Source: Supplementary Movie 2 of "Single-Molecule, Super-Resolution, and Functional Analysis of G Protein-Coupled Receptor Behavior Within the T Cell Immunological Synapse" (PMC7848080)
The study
The authors place primary human CD4+ T cell blasts on glass-supported lipid bilayers that stand in for an antigen-presenting cell, and use fluorescence microscopy to study how the chemokine receptor CXCR4 and other G protein-coupled receptors are arranged and move in the contact.

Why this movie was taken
It is part of the single-particle tracking of CXCR4. Cells express low levels of CXCR4-HaloTag, labelled with a JaneliaFluor 646 ligand (shown in blue), and are filmed live by TIRF microscopy, which shows only molecules within about 100 nm of the bilayer. Three panels: left, bilayer with the adhesion ligand ICAM1 only (resting), 10 min; centre and right, ICAM1 plus anti-CD3 Fab' UCHT1 (activating), 10 and 30 min. These times are the age of the contact. No chemokine is added. Acquisition was 50 ms per frame; the printed clock runs from 00:00 to 00:07 (about 7 s). Scale bar 5 µm.

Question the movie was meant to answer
How do individual CXCR4 molecules move and where are they in the contact, and does this differ with T cell activation or contact time?

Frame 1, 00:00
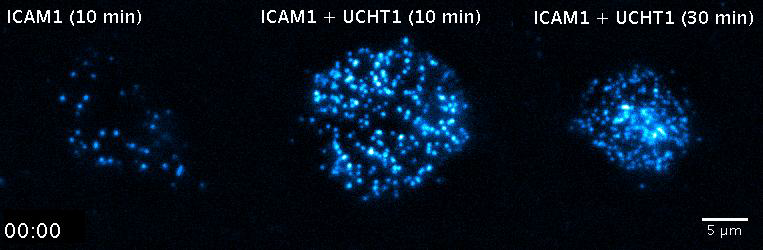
CXCR4 is a seven-pass chemokine receptor that lets CD4+ T cells sense CXCL12 through Gi signalling, and in other work it also associates with the T cell receptor and supports synapse formation. In these contacts, LFA-1 on the T cell binds ICAM1 in the bilayer and holds the membrane against it, while UCHT1 engages CD3 to trigger T cell receptor signalling and actin-driven spreading. With no chemokine added, the movie probes how CXCR4 moves on its own: whether receptors diffuse freely, are hindered by cortical actin or partners, or are held in place.

At the start, the ICAM1-only cell shows a few dozen separate CXCR4 spots in an irregular, patchy area, consistent with partial or uneven adhesion. The activated 10-min cell has spread into a round contact about 17 µm across, with CXCR4 throughout as discrete spots of unequal brightness; the brighter ones may be several receptors closer together than the optics resolve. The 30-min contact is smaller, about 12 µm, and signal is concentrated near its middle, perhaps from receptor gathering or from vesicles just above the membrane. These are three different cells, so expression and labelling could explain the density differences, and one frame cannot show mobility.

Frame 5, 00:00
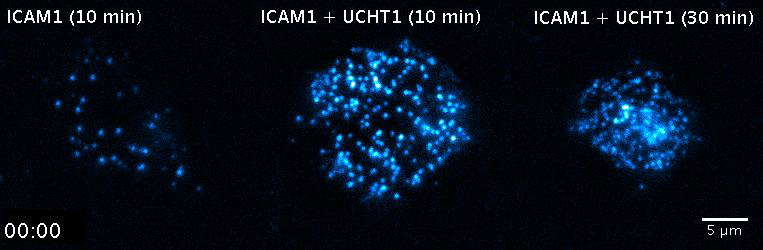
CXCR4 is already mobile in the membrane, but in less than a second most receptors explore only their immediate surroundings. In the activated 10-min cell, many spots shift by a few hundred nanometres or less in differing directions while the contact outline holds, which suggests lateral diffusion rather than whole-cell movement or shared actin flow. Others, including a bright close pair and a small group near the sparse centre, nearly keep their arrangement, so those receptors are probably slowed by cortical actin, binding partners or clustering; slow diffusion by chance could look the same over so short a time. Near the lower edge, neighbouring spots blur into a patch, which may be only passing overlap.

The ICAM1-only cell shows both behaviours too: one receptor near its edge travels just under a micrometre while others barely move, so mobility does not require CD3 engagement. In the 30-min cell the central concentration persists, but crowding hides individual paths there.

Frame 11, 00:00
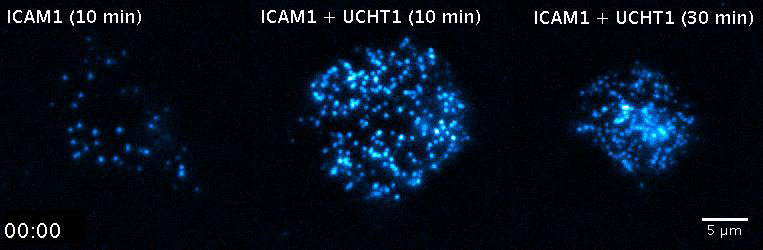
CXCR4 molecules keep diffusing laterally and pass in and out of each other's neighbourhoods within a fraction of a second. In the activated 10-min cell, the blurred patch near the lower edge opens into separate spots, supporting the earlier suggestion of passing overlap over a lasting cluster. The bright close pair in the upper half also loosens and dims as distinct spots become visible around it, so that brightness probably came partly from receptors crossing, and the pair was less stable than first described.

Other receptors remain nearly fixed: the small group beside the sparse centre keeps its arrangement, and one bright spot just below the centre barely moves. That contrast within one contact favours mixed mobility, with some receptors probably held by cortical actin or partners.

In the ICAM1-only cell, an outer spot fades, through bleaching or movement away from the bilayer. The 30-min cell's central concentration persists, making it more than a momentary crossing.

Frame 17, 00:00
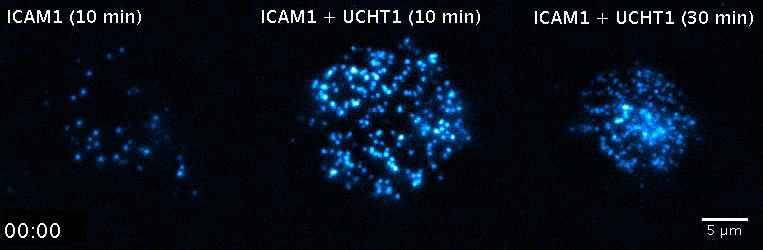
CXCR4 keeps rearranging over short distances while the larger pattern in each contact holds. In the activated 10-min cell, the dense group at the lower left loosens into more separate spots. In the upper left, a new bright spot appears as neighbours converge, probably through chance overlap. The sparse centre stays sparse, but this need not mean a barrier: at a typical membrane-receptor diffusion rate of about 0.1 µm²/s, known from other systems, a receptor would cover only about 0.3–0.4 µm in this roughly 0.3 s.

The small group beside the centre and the bright spot below it still barely move, strengthening the case for a slow or held fraction. A hazy patch also persists toward the right side, perhaps vesicular CXCR4 just above the membrane or receptors moving too fast to resolve.

In the ICAM1-only cell, an outer upper-left spot is lost while others shift. In the 30-min cell, a bright off-centre spot stays put, suggesting a stable cluster or docked vesicle.

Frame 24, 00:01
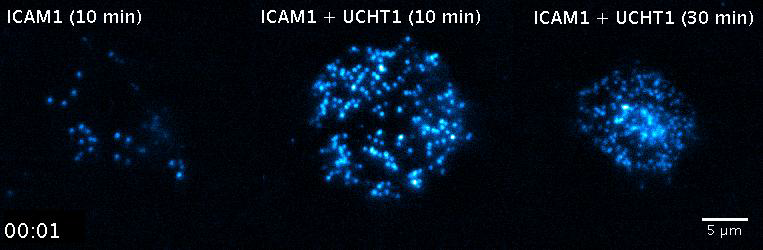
CXCR4 in the activated 10-min cell moves far enough in about a third of a second to break up temporary patterns. Early on, receptors in the upper left outline a loop around a receptor-poor patch a few micrometres wide. The loop then breaks up as spots appear inside it, so at least part of that gap is accessible membrane and probably arose from chance spacing. The sparse centre, by contrast, does not fill: a close pair at its left side fades to a faint remnant, probably through bleaching, though leaving the TIRF layer is possible.

The bright spot below the centre and a slanting row of receptors beside it hold their places while neighbours rearrange, adding support for a held fraction, perhaps tethered to cortical actin.

In the ICAM1-only cell, the outermost receptor, which had dimmed almost to background, shines again close to where it was last seen. If it is the same molecule, its loss of signal was reversible, so the edge membrane probably lifted briefly from the bilayer, or the dye blinked, and bleaching is ruled out. Several lower spots are lost while others shift by roughly a micrometre or less, so receptors there remain mobile without CD3 engagement. In the 30-min cell, the central concentration and bright off-centre spot persist.

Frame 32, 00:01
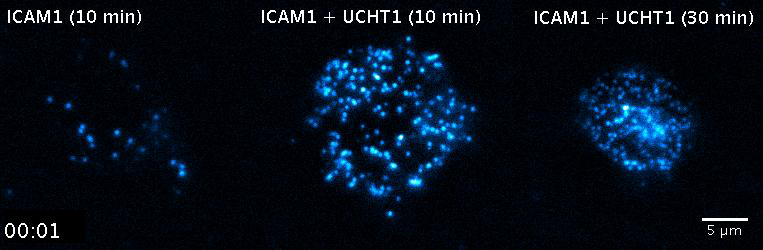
CXCR4 mobility in the activated 10-min cell now appears to vary by region. Over about 0.4 s, receptors in the dense upper-left and right-hand areas reshuffle, and the band bordering the sparse centre from above thins and breaks up. Within and beside that centre, a small trio above the middle, the bright spot below it and even one faint isolated spot hold position. The few receptors there may therefore be preferentially held, perhaps by actin or TCR-rich structures, though neither is labelled. The slanting row keeps its line but loses some spots. A brighter spot near its upper end drops to ordinary brightness within about 0.2 s without travelling, which fits bleaching of one of two overlapping receptors.

A spot also appears about 2 µm beyond the lower edge, possibly CXCR4 in a protrusion touching the bilayer, or stray material.

In the ICAM1-only cell, the lower-left group loosens and loses spots. The 30-min cell keeps its central concentration and stationary bright spot.

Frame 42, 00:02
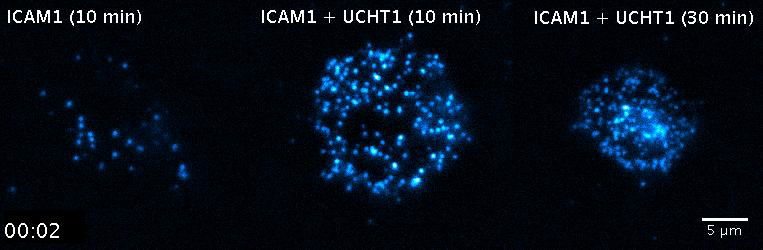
CXCR4 in the activated 10-min cell now splits more clearly into moving and held receptors. Around the sparse centre, the bright spot below it and the lower end of the slanting row keep their places across another 0.4 s or so, as does a bright elongated spot farther up. In the trio above the centre, one receptor shifts by about 0.4 µm while its neighbours stay, so those three are not one tethered group. The repeated stillness of the others makes slow diffusion by chance less likely and favours attachment, perhaps to cortical actin. Nearby, receptors at the centre's upper left thin out, widening the gap through movement or bleaching. At the lower edge, a bright cluster extends into a line along the margin, then loosens into separate spots, so it was at least partly passing crowding.

The spot beyond the lower edge vanishes almost at once, making the earlier protrusion idea less likely than drifting material.

In the ICAM1-only cell, one outer receptor moves about 1 µm outward while its neighbour barely moves, again showing mixed mobility without CD3 engagement. The 30-min cell keeps its central concentration.

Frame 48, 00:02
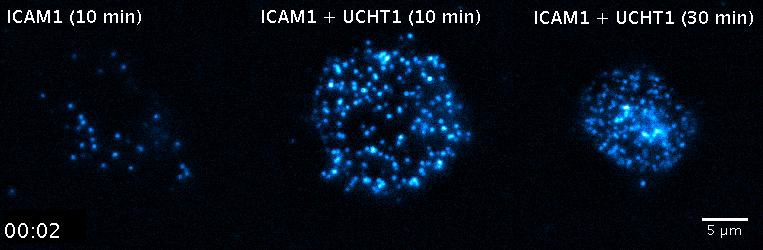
CXCR4's held fraction in the activated 10-min cell persists while some of those receptors lose signal. Across another 0.3 s, the bright spot below the sparse centre keeps its place, but one receptor of the trio above the centre travels about 0.7 µm to the centre's upper border while its neighbours stay, so mobile and held receptors sit side by side there. The bright elongated spot farther up and the lower end of the slanting row dim without travelling. Bleaching of one of several overlapping labels at an anchored site would explain this, though rotation or small movements out of the TIRF layer could too.

The sparse centre is not uniformly immobile: of the few faint spots inside it, one appears to move up to about 1 µm toward two that barely shift. This weakens the earlier idea that receptors there are preferentially held. In the right-hand region, distinct receptors rearrange and thin out over persisting haze.

In the ICAM1-only cell, a bright outer cluster at the lower right resolves into about three separate spots, so it was probably passing crowding. The 30-min central concentration remains.

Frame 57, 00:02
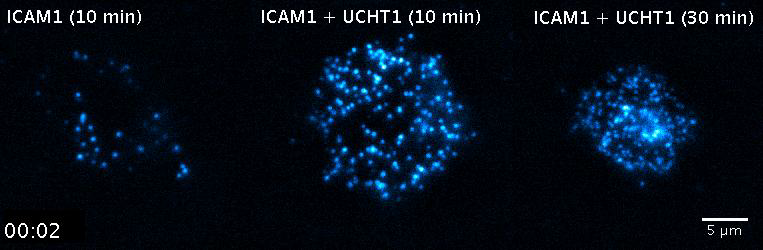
CXCR4 in the activated 10-min cell keeps its mix of held and moving receptors, while crowding builds at the upper margin. Over about 0.4 s, a few bright spots there become a dense arc as a receptor-poor patch opens just inside it. Neighbours have probably wandered together, as in earlier crowds that dispersed, though brief trapping at the edge is possible.

The trio above the sparse centre, the bright spot below it and a short row to the upper right hold their places, strengthening the case for anchoring. The faint group inside the centre stays together but shuffles by about half a micrometre, so scarcity there does not mean immobility. The slanting row's lower end still shines in place, so its earlier dimming was not loss of the site.

In the ICAM1-only cell, one receptor on the left appears to travel about 1.5 µm in small steps, fast diffusion without CD3 engagement. The 30-min central concentration and bright off-centre spot persist.

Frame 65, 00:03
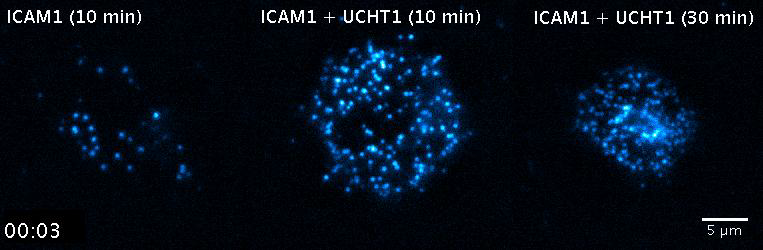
CXCR4 in the activated 10-min cell undoes another temporary crowd while a smaller set of receptors stays put. Over about 0.4 s, the dense arc at the upper margin loosens into a looser column running inward, so chance crossings explain it better than the edge trapping I suggested. The bright row at the lower right also breaks up into a blurred patch.

Around the sparse centre, a close pair to its upper right, about half a micrometre apart, keeps its spacing, and the bright spot below the centre barely moves. Such steadiness beside rearranging neighbours again favours anchoring, by a partner or cortical actin this movie cannot identify. One of the spots just above the centre fades without travelling, most simply by bleaching. The faint group inside shuffles slightly but stays together.

In the ICAM1-only cell, the left-hand chain spreads into a loose curve, while a right-hand spot brightens in place, perhaps two receptors overlapping. The 30-min central concentration persists.

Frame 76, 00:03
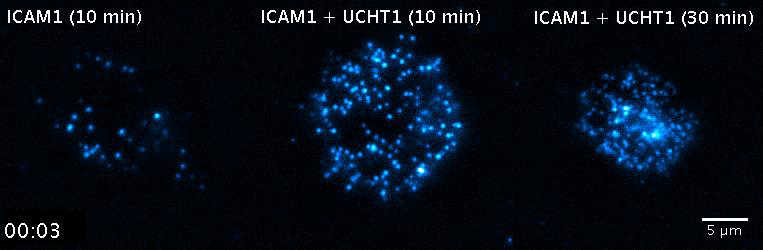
CXCR4 in the activated 10-min cell gathers and disperses within about 0.4 s, again beside receptors that do not move. At the upper right margin, several receptors merge into a bright streak and then come apart again, as expected for chance crossings. At the lower right, a loose group draws together and ends as one intense spot. Because it peaks only in the latest image, it could be more overlap, a brief cluster or a vesicle nearing the membrane.

The close pair to the upper right of the sparse centre keeps its half-micrometre spacing. The bright spot just below the centre drops to about a third of its brightness within roughly 0.15 s, yet a dim remnant stays at the same point. That is what bleaching of most of several labels at one held site would give, so the site probably contained more than one receptor. The compact faint group inside the centre opens into a slanting line toward the lower border, so receptors can move through this region.

In the ICAM1-only cell, the lower-right cluster separates into scattered spots, while the isolated bright spot holds position. Both modes therefore persist without CD3 engagement. The 30-min central concentration remains.

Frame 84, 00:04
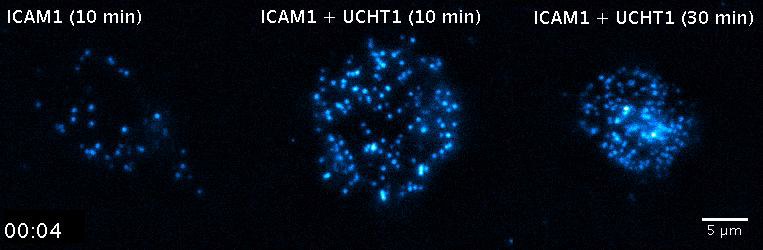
CXCR4 in the activated 10-min cell keeps the intense lower-right accumulation together for about 0.4 s, but not as one fixed object. It lengthens and ends as overlapping lobes within roughly a micrometre, which favours several receptors crowded in a small area over a single vesicle; brief confinement by cortical actin is possible, as is chance.

The close pair to the upper right of the sparse centre is reduced to one: the first member goes dark almost at once without travelling, while the other stays within about 0.1 µm. Bleaching of one of two held receptors explains this most simply, so the pair still counts as evidence for anchoring. Another receptor above the centre and one at its upper border also barely move while upper-left neighbours reshuffle, and the dimmed site just below the centre remains faintly visible in place. Farther below, a mobile receptor comes up beside a bright stationary one. One bright spot within the right-hand haze also holds its place, so that region is not only fast movers.

In the ICAM1-only cell, the upper row bends and scatters, while the isolated bright spot dims in place, consistent with one of two overlapping labels bleaching. The 30-min central concentration persists.

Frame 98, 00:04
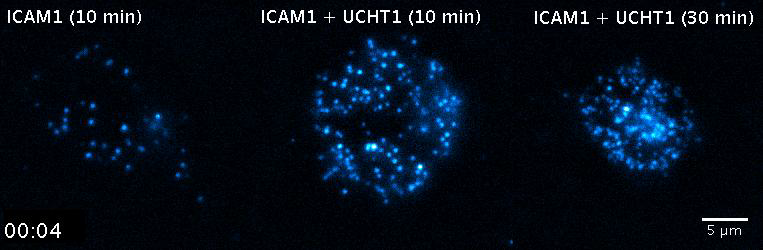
CXCR4 in the activated 10-min cell now shows longer-lived anchoring: over roughly 0.7 s, about twice the previous interval, several receptors stay in place while their neighbours reshuffle. The bright site below the sparse centre and the receptor above it hardly shift. At the upper border, one receptor disappears abruptly without travelling, consistent with single-step bleaching, while another nearby stays put. Two faint spots inside the centre also hold position and dim, so this region contains slow receptors as well as the movers seen earlier.

The intense lower-right accumulation loosens into a compact bright spot with dimmer neighbours, which makes partial, short-lived confinement more plausible than momentary overlap. On the right, the haze brightens as individual spots become harder to resolve.

In the ICAM1-only cell, at least two inner receptors stay still while the left-hand group rearranges, so holding does not require CD3 engagement. In the 30-min cell, one bright central spot disperses, but the off-centre one remains.

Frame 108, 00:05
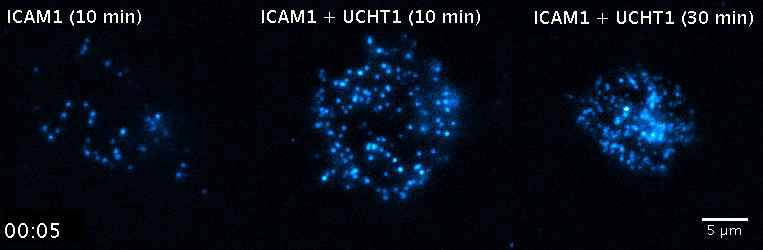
CXCR4 in the activated 10-min cell keeps its held sites over another 0.4 s or so, and the main one now looks like a small cluster. Below the sparse centre, at least two bright lobes about half a micrometre apart stay in place while the brighter one dims almost at once, as expected if one of several labels bleached at a tethered site. The receptor above the centre, another bright one at the upper left and faint spots inside the centre also barely move, so slow receptors occur both inside the sparse region and around it.

The intense lower-right spot splits almost immediately into separate receptors that stay within about a micrometre. Its peak brightness was therefore largely overlap, though brief confinement of the group remains possible.

In the ICAM1-only cell, receptors on the left spread apart by up to roughly a micrometre while the isolated bright spot moves less. The 30-min cell keeps its central concentration and bright off-centre spot.

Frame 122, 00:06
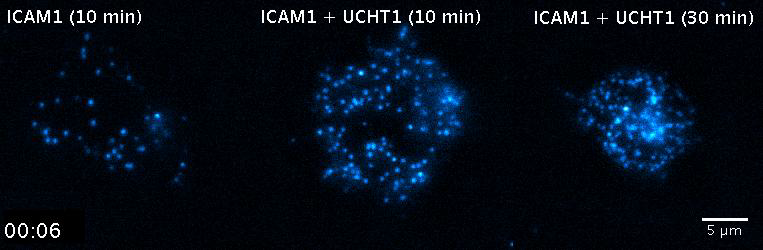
CXCR4 in the activated 10-min cell now gives its clearest view of a held fraction. Over roughly 0.7 s, the bright receptor at the upper left, the one above the sparse centre, two on the centre's right border and a faint one inside it all stay within about 0.1–0.2 µm. Free diffusion at the 0.1 µm²/s mentioned earlier would carry a receptor about 0.5 µm in that time, so several still receptors together favour anchoring or strong confinement, by partners that remain unidentified. The small cluster below the centre also persists.

Nearby, a bright pair at the upper left shifts, then dims and breaks up, and the intense lower-left spot is lost almost at once, so the mobile fraction keeps turning over. The right-hand haze broadens, perhaps as vesicular CXCR4 or unresolved fast receptors near the membrane.

In the ICAM1-only cell, the isolated bright receptor holds while the left-hand group rearranges. The 30-min central concentration and off-centre spot persist.

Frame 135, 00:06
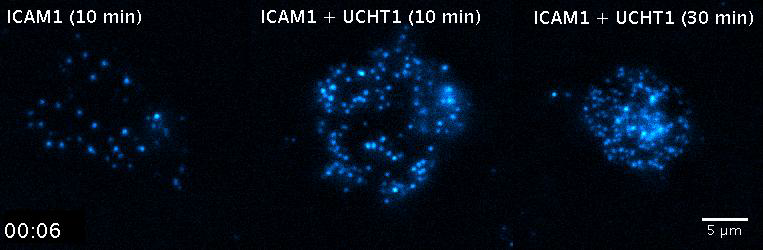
CXCR4 in the activated 10-min cell keeps both modes over another 0.6 s or so. The bright receptor at the upper left, the one above the sparse centre, one on its right border and a faint one inside it barely move. One at the centre's upper right loses its signal in a single step, without travelling, after staying within about 0.1 µm of one point since the movie began, more than 6 s. Holding can therefore last for seconds, and its end here is most simply bleaching. The small cluster below the centre ends as two bright lobes after a neighbour moves up to it, so it is at least partly a meeting point of held and mobile receptors, with specific capture only one possibility.

Nearby, a lower-left accumulation brightens, then disperses, while receptors gather at the left margin. The right-hand haze concentrates into a brighter patch, which somewhat favours vesicular CXCR4 nearing the membrane, though receptor crowding remains possible.

In the ICAM1-only cell, the left and upper receptors spread while the isolated bright one holds. The 30-min central concentration persists. A bright spot shows well outside that contact only in the last image, so it may be drifting material, while a dim signal closer to the margin recurs in place and may mark a thin protrusion.

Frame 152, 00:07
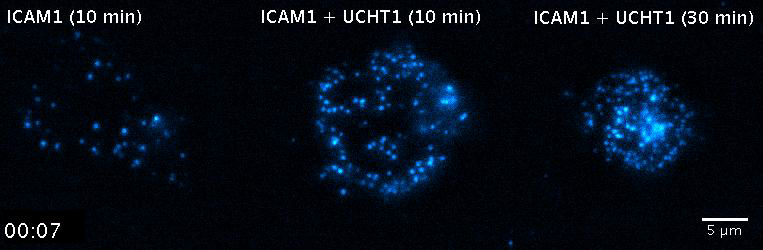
CXCR4 in the activated 10-min cell loses signal from some held sites during this last 0.85 s or so, but the others stay put. The bright receptor at the upper left first fades in place to about half, then a dimmer remnant shifts by roughly half a micrometre. Bleaching of one label at a shared site, with the other receptor then moving off, would fit, but a passing neighbour is possible. The one on the sparse centre's right border is lost abruptly in place, most simply by bleaching. Two receptors above the centre and a faint one inside it barely move. Below the centre, the two bright lobes dim to ordinary spots while two nearby receptors hold, so this site now looks more like a loose neighbourhood than one stable cluster.

Mobile receptors open the lower-right crowd into a row along the margin and gather briefly at the left edge. Two bright spots within the right-hand haze keep their places, favouring a membrane structure or vesicles near the bilayer.

In the ICAM1-only cell, the isolated bright receptor and two inner ones hold while others rearrange, so both modes occur without CD3 engagement; any shift in proportions needs tracking. The 30-min central concentration lasts, while the bright outside spot is gone by the next image, making drifting material likelier than a protrusion.

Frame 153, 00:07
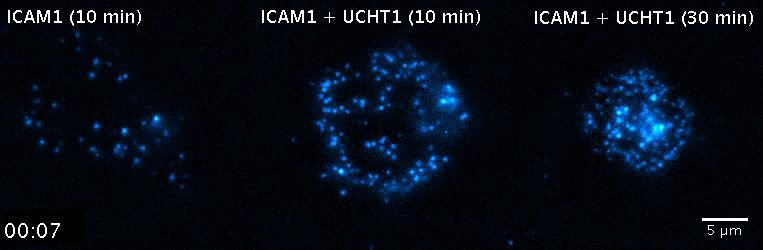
CXCR4 in the activated 10-min cell stays largely in place over this final step of about 50 ms, as both held and mobile receptors should. About seven receptors below the sparse centre keep nearly the same arrangement, within about 0.2 µm, as do the receptors above the centre. Even free diffusion at about 0.1 µm²/s would carry a receptor only some 0.1–0.15 µm in this time, so the stillness adds nothing to the case for anchoring, which rests on the longer intervals.

Mobile receptors still rearrange at the periphery: the brightest lower-right spot separates into about three, while two near the upper margin draw together into an elongated one. On the left, a bright spot dims into two lobes in place, through small separation, bleaching or both. The right-hand haze persists, but its bright spots shift in relative intensity, so its source remains unclear.

The ICAM1-only cell keeps its isolated bright receptor while upper ones shift slightly, and the 30-min central concentration persists. Mixed mobility therefore appears without CD3 engagement; its effect on the proportions cannot be judged by eye.

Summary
CXCR4 in these T cell contacts behaves as a mixture of receptors that wander in the membrane and receptors that are slow or held. LFA-1 binding to ICAM1 holds the membrane near the bilayer, and UCHT1 adds CD3 engagement; with no chemokine, the motion is that of unstimulated receptors. In the activated 10-min cell, CXCR4 starts spread across the contact (00:00). Crowds form and disperse within fractions of a second, such as the upper-margin arc at 00:02–00:03, so most are probably chance meetings. Several receptors around the sparse centre stay within about 0.1 µm for seconds: one at its upper right for more than 6 s (00:00–00:06), a close pair nearby for almost 4 s before one member goes dark. Several held sites dim in place in steps, as bleaching would give. One receptor switches, moving about 1 µm to the centre's upper border (00:01–00:02), then staying there for over 2 s. Cortical actin or partners could hold them, but neither is labelled. By 00:07 about a third of the resolved spots are gone, largely through bleaching I think. The ICAM1-only cell has sparse receptors, some travelling a micrometre or more, others barely moving. The 30-min cell keeps a denser, brighter middle and one held off-centre site from 00:00 to 00:07.

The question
The movie answers this partly. CXCR4 shows both mobile and slow behaviour with and without CD3 engagement: the ICAM1-only cell's left group rearranges throughout, while its isolated bright receptor stays within roughly 0.1–0.2 µm of one point, beside that cell's hazy region. Among receptors that could be followed for 1 s, about 45% in the activated 10-min cell and 20% in the ICAM1-only cell stayed within about 0.1 µm, and the typical 50 ms step was smaller in the activated cell (0.07 against 0.10 µm). Another activated 10-min cell from the same study gives about 50%. This suggests more holding with activation, but there is only one resting cell, so it is a lead rather than an answer. At 30 min the figure is about 30%, but crowding makes those paths unreliable. CXCR4 occupies scattered patches in the ICAM1-only cell, a centre-poor pattern in the activated 10-min cell (compare 00:00, 00:03 and 00:07), and a central concentration at 30 min in every frame. The other activated 10-min cell has a bright middle too, so central gathering is not specific to contact age. Tracking across many cells is needed.

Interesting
1. CXCR4 thins more inside the activated 10-min contact than at its margin: signal falls by about half in the inner half of the radius and by 35–40% at the edge (00:00 to 00:07). Unbleached receptors may diffuse in from membrane outside the TIRF layer and replenish the edge first; central exclusion or membrane lifting are alternatives. Moderately sure of the pattern, unsure of the cause. Test: intermittent illumination with a membrane dye and interference reflection.

2. Each cell has one hazy region: on the right in both 10-min cells and central at 30 min. In the activated 10-min cell its outer part dims by 00:02 and then brightens again to 00:07 while most of the contact fades, so unbleached CXCR4 is probably being supplied there. It could be vesicular CXCR4, perhaps near the centrosome, or fast receptors. Moderate confidence in the supply, low in its source. Test: cell-impermeant HaloTag ligand, variable-angle TIRF, and endosome and centrosome markers.

3. CXCR4 in the ICAM1-only cell reaches roughly 3–4 µm farther left by 00:05–00:07, and resolved spots fall from about 38 to 30 by 00:02 and then return to about 38, so receptors enter the imaged layer as fast as they bleach. The contact may be extending, or receptors may be diffusing into membrane already attached. Moderately sure of the pattern, low confidence in the cause. Test: a membrane marker with CXCR4 tracking, with and without actin inhibition.

